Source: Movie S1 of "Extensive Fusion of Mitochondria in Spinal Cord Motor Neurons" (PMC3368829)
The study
The authors culture spinal cord neurons from embryonic day 14 rats and infect them with a lentivirus encoding mitoKaede, a mitochondrial matrix protein that changes from green to red fluorescence after blue light. They mark some of the mitochondria in living motor neurons and follow them over minutes to hours.

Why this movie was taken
It is the short-term view after marking a cell body. A spot about 30 µm wide over one cell body was lit for about one minute. Left panel, green channel (unconverted mitoKaede); middle, red channel (photoconverted mitoKaede); right, merge. In this experiment a second virus encoding a short-lived GFP was also used to mark the cell body, so green may include GFP. No drug is mentioned. The text says images every 10 s for 30 min, of which this is a portion; the printed clock runs from 00:39:20 to 00:59:40, about 20 s per frame, and its zero point is not explained. Scale bar 10 µm.

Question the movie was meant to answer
What do marked and unmarked mitochondria in and around the cell body do over minutes, and does their distribution change?

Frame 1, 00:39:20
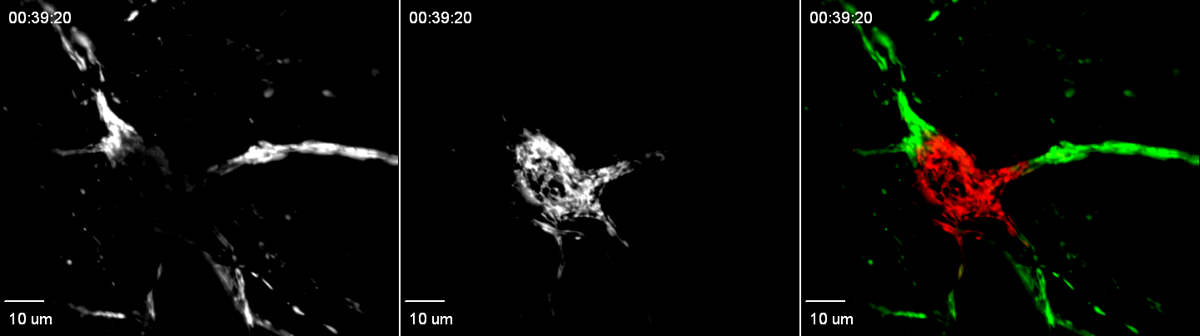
This is a cultured spinal motor neuron whose mitochondria supply ATP and buffer calcium in the cell body and its long processes. In neurons generally, kinesin motors carry mitochondria outward along microtubules and dynein carries them back, many stay anchored, and fusion and fission mix and divide their contents. Because mitoKaede sits in the matrix and its conversion is irreversible, converted protein reports where a mitochondrion, or matrix it has shared, came from. The experiment asks whether marked somatic mitochondria leave, unmarked ones enter, or the two fuse.

At this point the two populations are still largely separate. Converted mitochondria form a dense, interwoven network through the cell body, with dark gaps, the largest probably over the nucleus, and reach into the bases of several processes. Unconverted mitochondria pack the thick processes just beyond, in bundles aligned with the long axis, as expected along microtubules. The cell body has almost no unconverted signal, so conversion was nearly complete and any GFP there contributes little. At the borders, and in one mitochondrion in a thin process below the cell body, both forms overlap. That could mean partial conversion at the spot's edge, superimposed organelles or fusion; one frame cannot distinguish them. Scattered unconverted mitochondria nearby probably lie in other neurites.

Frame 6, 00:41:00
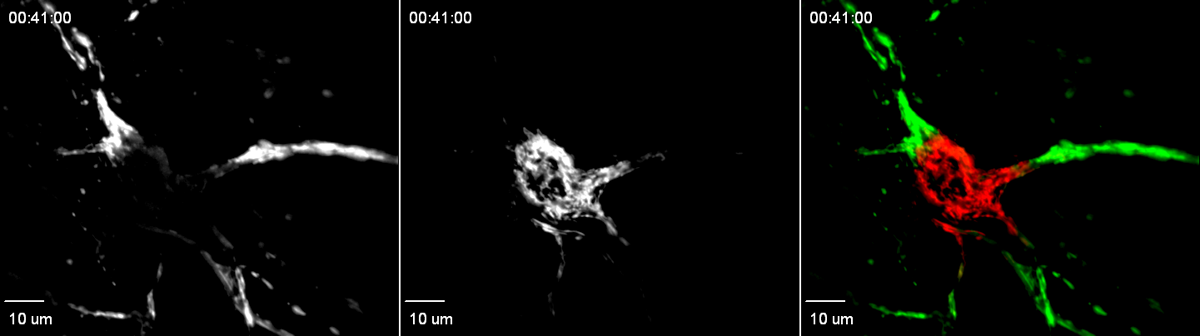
An unconverted mitochondrion is entering the cell body from the process on the right. At 00:40:40 a slender unconverted strand a few micrometres long lies at the base of that process, among converted mitochondria, and at 00:41:00 it is gone from there while an unconverted patch has appeared about 5 to 6 µm further in, near the upper rim of the soma. If this is one organelle, it moved at roughly 0.3 µm/s, a motor-driven pace. Dendritic microtubules generally have mixed polarity, so the direction alone does not say whether dynein or kinesin pulled it.

Most mitochondria do not travel. The converted network changes the shape of its strands and gaps, but its bulk stays in the cell body and process bases, as expected of crowded, partly tethered organelles.

The faint unconverted strand beneath the cell body brightens along its whole length without changing path, so a small focus change explains it better than entry. The mitochondrion carrying both forms in the thin process below barely moves and keeps its mixed signal, leaving partial conversion and earlier fusion open.

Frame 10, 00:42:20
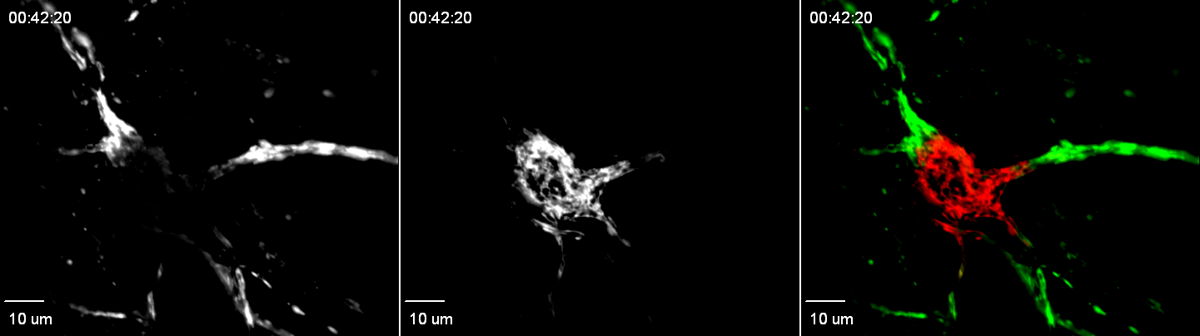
The unconverted mitochondrion that entered from the right process appears to cross the cell body. It lies on the upper rim of the soma at 00:41:20, is about 7 µm further along that rim at 00:41:40, next to the unconverted bundle of the upper process, and is no longer separate at 00:42:00. That is about 0.25 to 0.35 µm/s, close to or above the 0.3 µm/s others have used to select microtubule-based runs in motor neurons (PMC4728333). It probably passed through and joined or slid behind the bundle, so entry need not mean staying.

Traffic also runs toward the soma in the right process. A converted speck lies some 26 µm beyond the somatic border at 00:41:00, about 11 µm closer at 00:41:20 and 5 µm closer again at 00:41:40, then is lost in the mixed patch at the process base. One marked mitochondrion returning at about 0.3 to 0.55 µm/s fits best, though 20 s sampling cannot exclude several.

These are individuals. The somatic network adjusts only locally and the borders of both populations hold, so most mitochondria are probably anchored, paused or confined by crowding.

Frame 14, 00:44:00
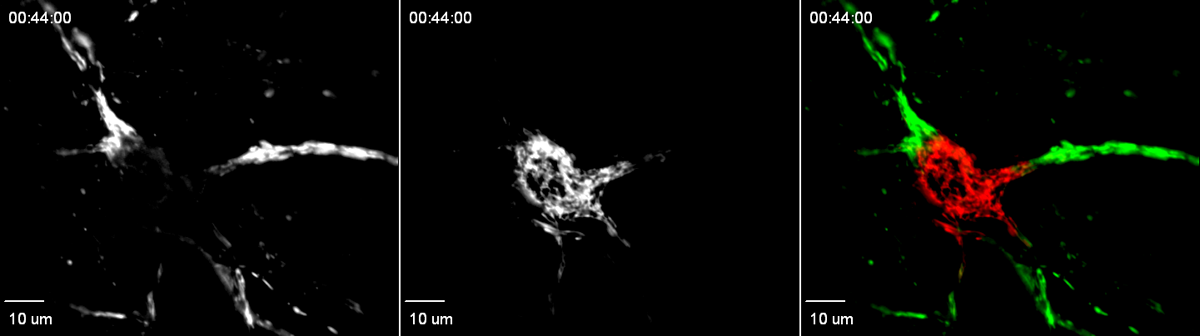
A small unconverted mitochondrion has separated from the bundle at the upper end of the soma. At 00:42:40 it is distinct from the bundle's lower tip, which was unusually bright at 00:42:20, and it lies about 2 µm inward along the left edge of the cell body. It then stays there to 00:44:00. A short pull by a motor followed by a pause would produce this, and division from a longer mitochondrion in the bundle is possible.

The base of the right process is the other active border. Unconverted and converted mitochondria lie side by side, and the mixed patches shift by a micrometre or two, with slightly more unconverted signal than before. A few mitochondria may be sliding past one another along shared microtubules, and no single organelle can be followed across here.

The rest of the neuron's mitochondria hold their territories. The faint strand beneath the cell body brightens along its whole length midway, then fades within 20 s, which transport would not do; it is probably a neurite drifting through focus. The mixed mitochondrion in the thin process stays essentially in place.

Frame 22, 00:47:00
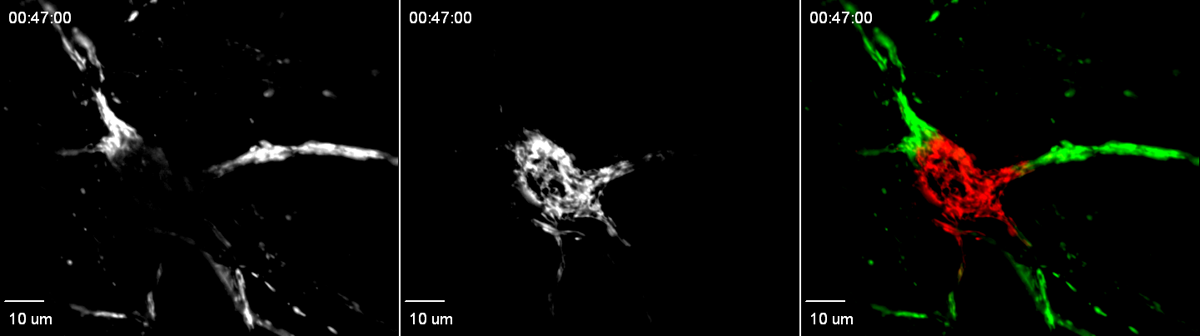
Individual mitochondria now move across both borders while the bulk stays in place. The unconverted mitochondrion at the left edge of the soma starts to move at about 00:44:40, and by 00:45:40 has gone some 4.5 µm further into the cell body; it then backs up by about a micrometre and dims from view by 00:46:40. A second small unconverted fleck appears beside the upper somatic gap at 00:45:40 and remains there. Marked mitochondria move too: one that rested about 6 µm out at the base of the upper process shifts 3 µm outward between 00:45:40 and 00:46:20, then pauses. Such starts, stops and reversals fit motors that engage and release.

The stable borders of everything else speak to connectivity. In other cells a labelled matrix protein fills its connected compartment within about 2 s (PMC3981180), so an open link between the somatic network and the unconverted bundles should blur the border widely. Most mitochondria on either side are probably separate compartments, though brief or rare fusions remain possible.

The mixed mitochondrion in the thin process stays put. It looks slightly richer in converted signal at the end, but too little to infer new fusion.

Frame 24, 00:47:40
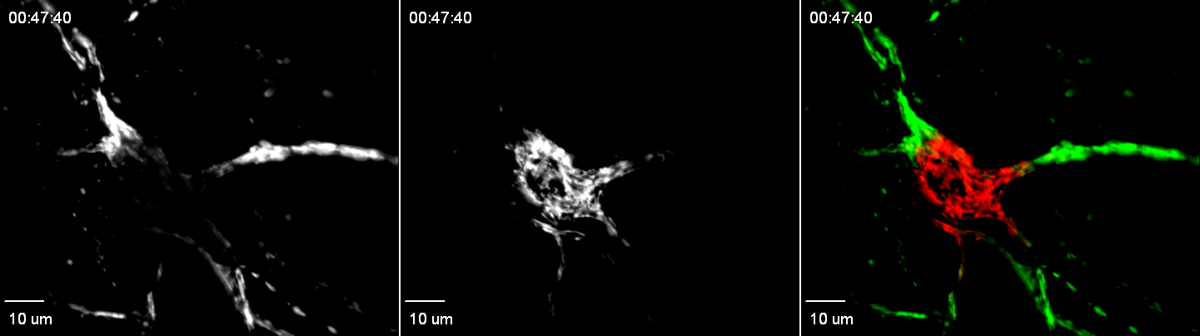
Another unconverted mitochondrion is entering the cell body from the right process. At 00:47:20 a slender strand lines the lower edge of that process base, and at 00:47:40 it is gone from there while a bright unconverted streak lies about 5 µm further in, at the junction with the soma. That is about 0.26 µm/s, within the usual range for motor-driven transport. The faint strand beneath the cell body brightens in the same frame, so focus did shift slightly, but a focus change would not remove one streak while revealing another further along the same path.

At the same time a narrow tongue of unconverted mitochondria pushes about 4 µm out of the upper bundle into the soma, reaching the upper somatic gap where the small fleck lay. The two events together suggest that the unconverted population supplies the soma from more than one process.

The converted network around both changes little, so there is no sign of matrix mixing. The mixed mitochondria in the lower-right process and the thin process below stay in place.

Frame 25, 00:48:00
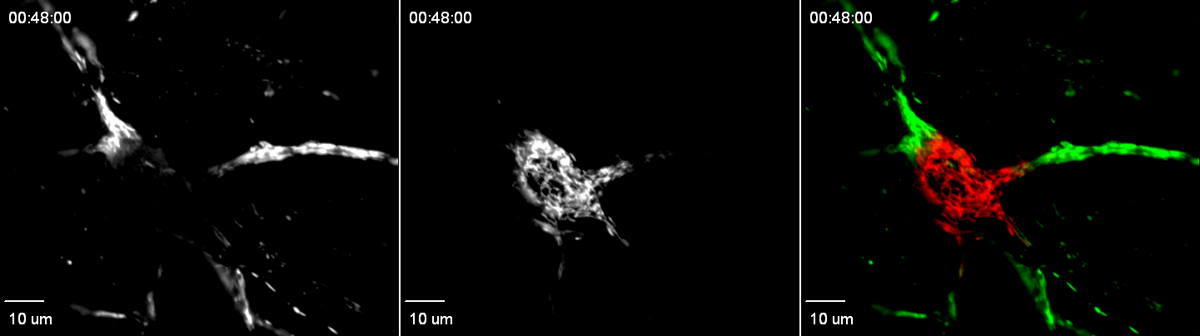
Two unconverted mitochondria are now inside the cell body. The one that came from the right process has moved about 4 µm further along the upper rim of the soma, away from that process. The tongue from the upper bundle has become a separate mitochondrion, about 3 µm long, beside the upper somatic gap and roughly 2 µm further in than the tongue's tip. Some division, or simple sliding out of the bundle, would separate it; the frames cannot say which.

The focal depth also changed in these 20 s. Fine converted tubules and small round gaps stand out across the soma, while the strand beneath it and the thin converted filament below fade together, as unrelated organelles would not. The focus change may sharpen the newcomers, but both continue paths already visible before it. The view also shows that the somatic network is woven from slender mitochondria, with the gaps probably occupied by the nucleus and other organelles.

The converted signal around the newcomer by the gap does not rise, so it overlaps converted neighbours rather than sharing matrix with them. The mixed mitochondria in the lower processes stay in place.

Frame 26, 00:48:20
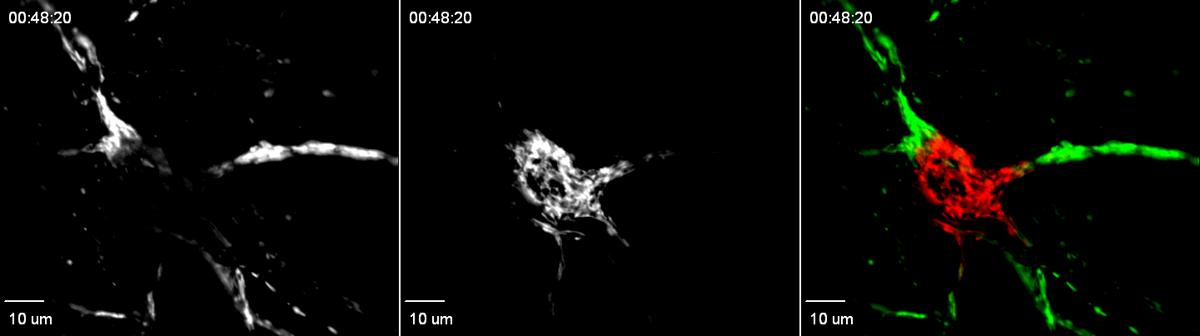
Both unconverted mitochondria remain inside the cell body after the focus returns, which makes a focus effect unlikely as the reason they appeared. The one from the right process creeps about a micrometre further along the upper rim, while the one beside the upper gap stays where it stopped. The unconverted strand beneath the soma and the thin converted filament below it reappear along their former paths, and the fine somatic tubules blur slightly, so the previous view was indeed at another depth.

The restored filament reaches the upper end of the mixed mitochondrion in the thin process. The filament looks almost purely converted while the mixed mitochondrion carries both forms. A shared open matrix should have evened out that difference, so they are probably separate mitochondria lying end to end.

At the base of the right process, the thin unconverted link to the mixed patch has faded, leaving a gap of about a micrometre. A slender mitochondrion may have drawn back or left focus; the patch itself stays put.

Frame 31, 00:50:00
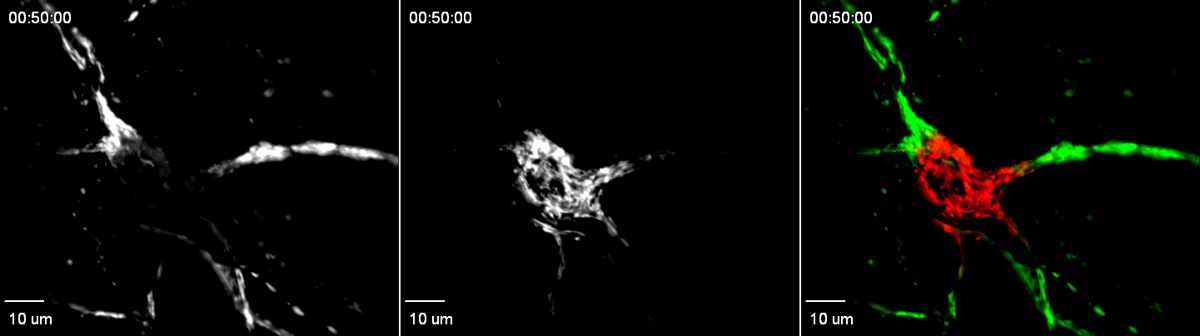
One unconverted visitor appears to leave the cell body while the other settles. The mitochondrion that came from the right process lies stretched along the upper rim at 00:48:40, about 3 µm further on, and is gone at 00:49:00, having probably reached the bundle of the upper process. Its visible path across the soma is about 14 µm in 80 s. Mitochondria can therefore pass from one process toward another through the soma.

The second, beside the upper gap, becomes a curved rod, and from 00:49:00 a thin unconverted tail links it to the upper bundle it came from. Stretching between a moving end and a tethered end is one reading. Its signal stays distinct from its converted neighbours.

In the right process a faint converted speck creeps outward by about 2 µm, some 20 µm beyond the somatic border. At the process base the gap beside the mixed patch nearly closes, so it did not show lasting withdrawal. The strand beneath the soma dims, then brightens along its length, as with refocusing. The somatic network reshapes only finely, consistent with anchoring or confinement.

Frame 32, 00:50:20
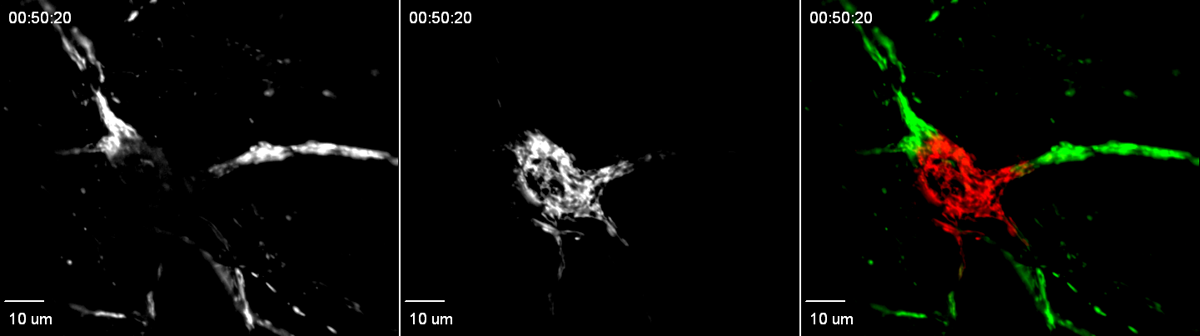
The mitochondria stay within their territories over these 20 s, and most of the change is a shift in viewing depth. The strand beneath the soma dims along its length while the somatic tubules and small round gaps sharpen, the same pairing seen at 00:48:00. This supports reading its earlier brightening as refocusing rather than entry.

The sharper view helps in the lower-right process, where a thin unconverted strand runs beside separate converted ones and reaches about 4 µm nearer the soma than at the start. At least some of the mixed signal there therefore probably comes from distinct mitochondria lying in parallel, perhaps along neighbouring microtubules. The patch at the base of the right process likewise looks more like interleaved strands.

The unconverted mitochondrion beside the upper somatic gap has kept its place for over two minutes since it came in from the upper bundle, and the tail linking it to that bundle is now fainter and broken. It looks like an arrival that has paused or been tethered. Its unconverted signal has not visibly spread into its neighbours, which argues against a lasting open matrix connection.

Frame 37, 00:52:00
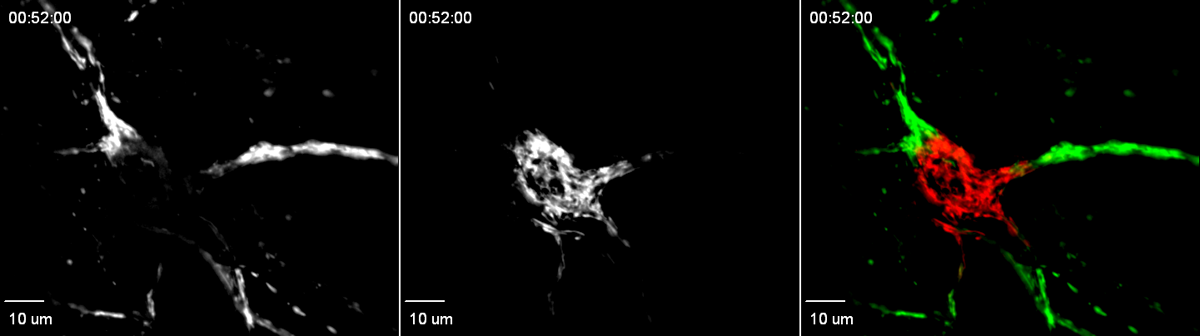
A marked mitochondrion moves out along the upper process. It lies about 9 µm beyond the somatic border at 00:50:40, a few micrometres farther out than at the start, runs about 3.5 µm outward by 00:51:00 and another micrometre by 00:51:20, and then pauses about 14 µm out to 00:52:00. The run averages at least 0.17 µm/s, and a fast step between pauses fits motor-driven export, probably by kinesin if the local microtubules point outward. It was already in the process base when filming began, so its exit from the soma itself was not seen. It stays compact, with no visible spread of converted matrix into its unconverted neighbours.

In the right process, a fainter converted speck keeps creeping outward, to about 26 µm beyond the border. Exit of marked mitochondria is thus not confined to one process.

The bulk of both populations keeps its territory. The unconverted mitochondrion beside the upper gap stays paused. At the base of the right process a short unconverted strand begins to point toward the soma by 00:52:00.

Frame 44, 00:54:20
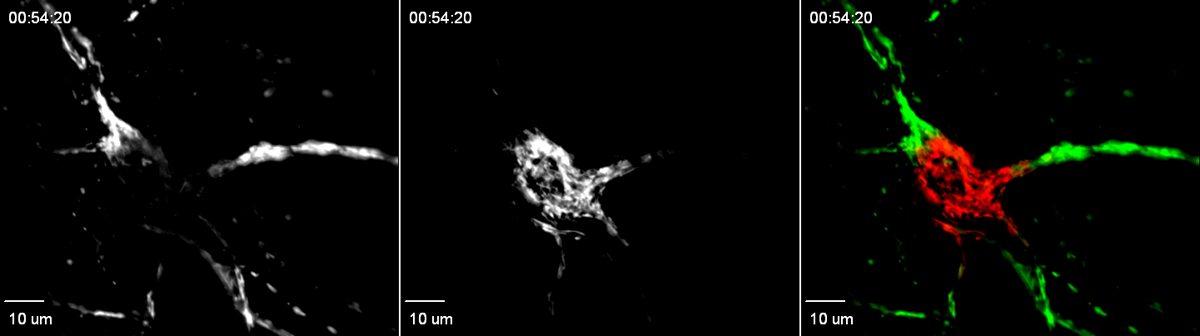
Unconverted mitochondria now advance into the cell body from two processes. At the base of the right process, the strand that began pointing inward extends by a few micrometres to 00:53:40, separates from its bundle at 00:54:00, and lies inside the soma at 00:54:20, about 3 µm further on. From 00:54:00 the edge of the upper bundle also advances, by about 2.5 µm in 40 s, as a streak along the upper rim. A streak continuous with the bundle fits mitochondria sliding in; newly made protein or recovering GFP should instead brighten the soma more evenly, which it does not.

The marked mitochondrion in the upper process stays paused until 00:54:00, then moves about 2 µm back toward the soma by 00:54:20. Its reversal suggests that opposing motors are both available to it, and shows that export is not one-way.

The arrival beside the upper gap folds from a curved rod into a compact shape at 00:53:20 without leaving its place, its contents still not visibly shared with its neighbours. The converted network otherwise keeps its territory.

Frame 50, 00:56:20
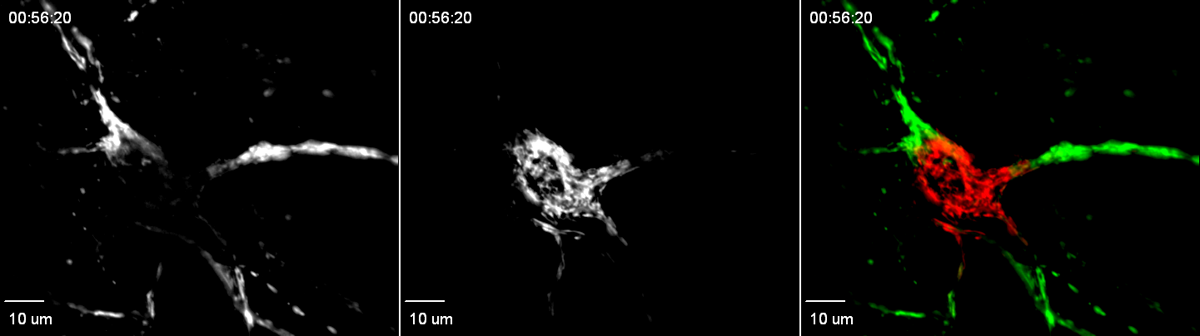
Mitochondria cross the borders of the soma in both directions over these two minutes. Along the upper rim, the unconverted streak from the upper bundle advances about 3 µm more, for nearly 6 µm since 00:53:40. At 2 µm a minute this is slower than a single transport run, so it may be several mitochondria moving stepwise or a bundle being pulled. The unconverted mitochondrion from the right process moves deeper, through the base of the soma, and stops by 00:55:20 some 8 µm from where it left its bundle. Other unconverted flecks appear near the right base from 00:55:00 and come and go.

Outward, a converted mitochondrion emerges beyond the mixed patch of the right process at 00:55:00 and travels 13 µm by 00:56:20, slowly at first and then at about 0.24 µm/s, reaching about 25 µm beyond the somatic border. It is compact, and the strongly unconverted bundle it passes shows no such signal of its own, so crossover does not explain it.

The marked mitochondrion in the upper process moves another micrometre or so inward, then pauses about 10 µm out. The converted network still keeps its bulk in the soma.

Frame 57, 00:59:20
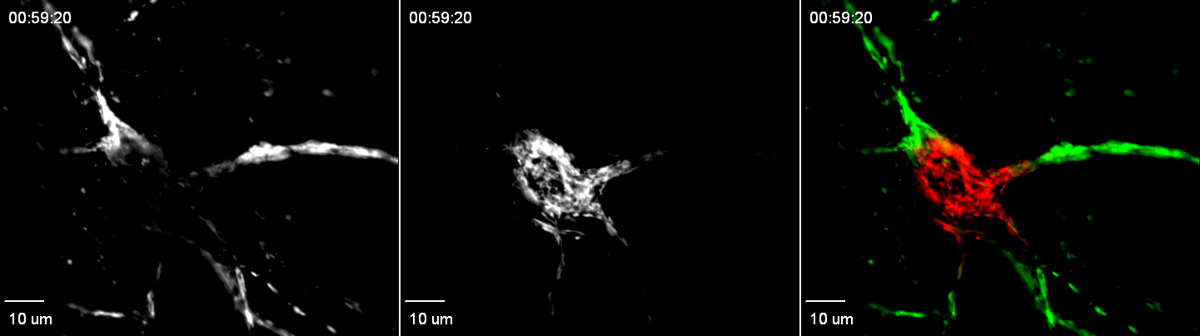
The newly arrived unconverted mitochondria mostly stay in the cell body. The streak along the upper rim draws back by about a micrometre or two at its tip, but its part nearer the upper bundle remains and brightens, so the advance is partly retained. Near the right base an unconverted mitochondrion, bright at 00:57:20, moves about 2 µm inward by 00:57:40 and then holds its place through 00:59:20. The arrival beside the upper gap also stays. In these cases entry ends in a pause or tethering within the soma.

In the lower-right process, unconverted mitochondria are now densest nearer the soma, and a small fleck lies inside the soma close to that base at 00:58:40 and 00:59:20. Entry there too is likely, but its path was not followed. At the right base a further unconverted strand appears on the somatic side at 00:59:20.

Marked mitochondria outside the soma remain as well: one about 10 µm out in the upper process, and one about 32 µm out in the right process, both nearly still. None visibly mixes its matrix with neighbours. Most of the converted network keeps its territory.

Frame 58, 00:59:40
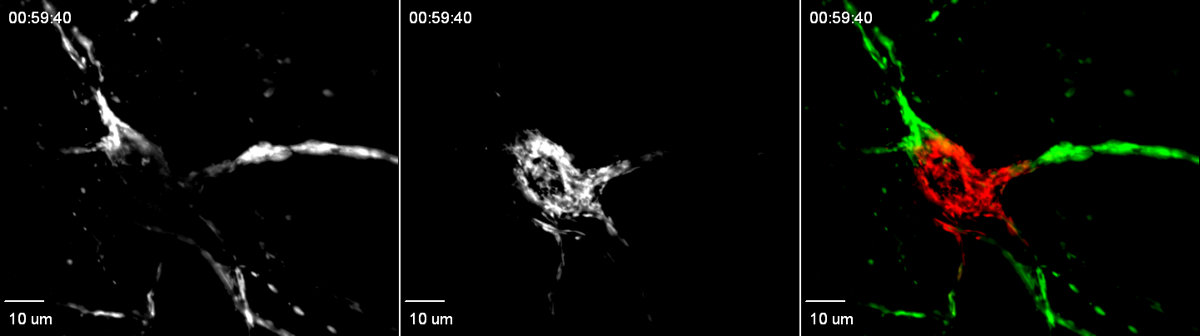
The neuron's mitochondria make only small movements in these last 20 s. The unconverted strand at the base of the right process lengthens by about a micrometre toward the soma, while the arrivals nearby and beside the upper gap stay put. The strand beneath the soma brightens along its existing path, matching the focus-linked changes seen before.

Over the 20 min of this clip, most marked mitochondria stayed in the soma and process bases, and most unmarked ones stayed beyond them, probably held by anchoring, pausing and crowding. Against that background, individuals crossed the borders both ways: unconverted mitochondria entered from the upper and right processes, at least one apparently passing through the soma, and marked ones moved out, and sometimes back, along the upper and right processes. The arrival by the upper gap and the mixed mitochondrion below still differ from their converted neighbours, so extensive matrix sharing is unlikely at those sites. Slow exchange over hours, or brief fusion, remains possible.

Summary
Motor neuron mitochondria make ATP and buffer calcium. In neurons generally, motors carry some along microtubules while many stay anchored. At 00:39:20, converted mitoKaede marked a dense mitochondrial network in the soma and process bases, and unconverted mitochondria filled the processes beyond.

Over 20 min the bulk of both populations kept its territory, but individuals crossed the borders in both directions. Unconverted mitochondria entered from the right process (00:40:40 to 00:41:40, 00:47:20 to 00:48:40, 00:53:40 to 00:55:20) and from the upper bundle (00:42:40, 00:47:40), at about 0.2 to 0.35 µm/s in their runs. Two seem to have crossed the soma to the upper process; others stopped, and one stayed beside the upper gap from 00:48:00 to the end. From 00:54:00 an unconverted streak advanced nearly 6 µm along the upper rim and partly drew back.

A marked mitochondrion in the upper process moved from about 6 to 14 µm beyond the soma, then back to about 10 µm. In the right process one moved inward (00:41:00 to 00:41:40) and one ran 13 µm outward (00:55:00 to 00:56:20). Most mitochondria seem anchored, paused or confined, with a mobile minority.

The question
Largely answered. Mitochondria exchange between soma and processes within minutes, in both directions, by individual runs with pauses and reversals, while the overall distribution changes little (00:39:20 against 00:59:40). The visible net change is more unconverted mitochondria at the soma's upper rim and right base, and a few marked ones out in the processes.

Focus shifted slightly every 140 s or so, and accounts for the flickering strand beneath the soma, but not for organelles that advance along a path or persist. Lasting fusion was not shown. Sampling every 20 s, apparently in one focal plane, can miss fast or brief events and leaves some identities between frames inferred.

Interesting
1. The soma serves as a thoroughfare as well as a source. Unconverted mitochondria from the right process appear to pass along its upper rim to the upper process in about a minute (00:40:40 to 00:41:40, 00:47:20 to 00:48:40). Confidence: moderate, since each was seen in only a few frames. Test: convert mitochondria in one process only and image every 1 to 2 s for their arrival in another.

2. Arrivals stayed distinct. The mitochondrion by the upper gap kept its unconverted signal beside converted neighbours for over 11 min, with no rise of converted signal. Close contact therefore did not bring lasting matrix continuity there. Confidence: moderate. Test: fast z-stacks of arrivals, with and without mitofusin knockdown.

3. Unconverted signal advanced along the upper rim as a streak continuous with the bundle, at about 2 µm a minute, slower than the single runs. A group of mitochondria moving stepwise fits better than new protein or recovering GFP, which should brighten the soma evenly. Confidence: moderate for entry, low for the mechanism. Test: omit GFP, block protein synthesis or disrupt microtubules separately, and see which stops the streak.

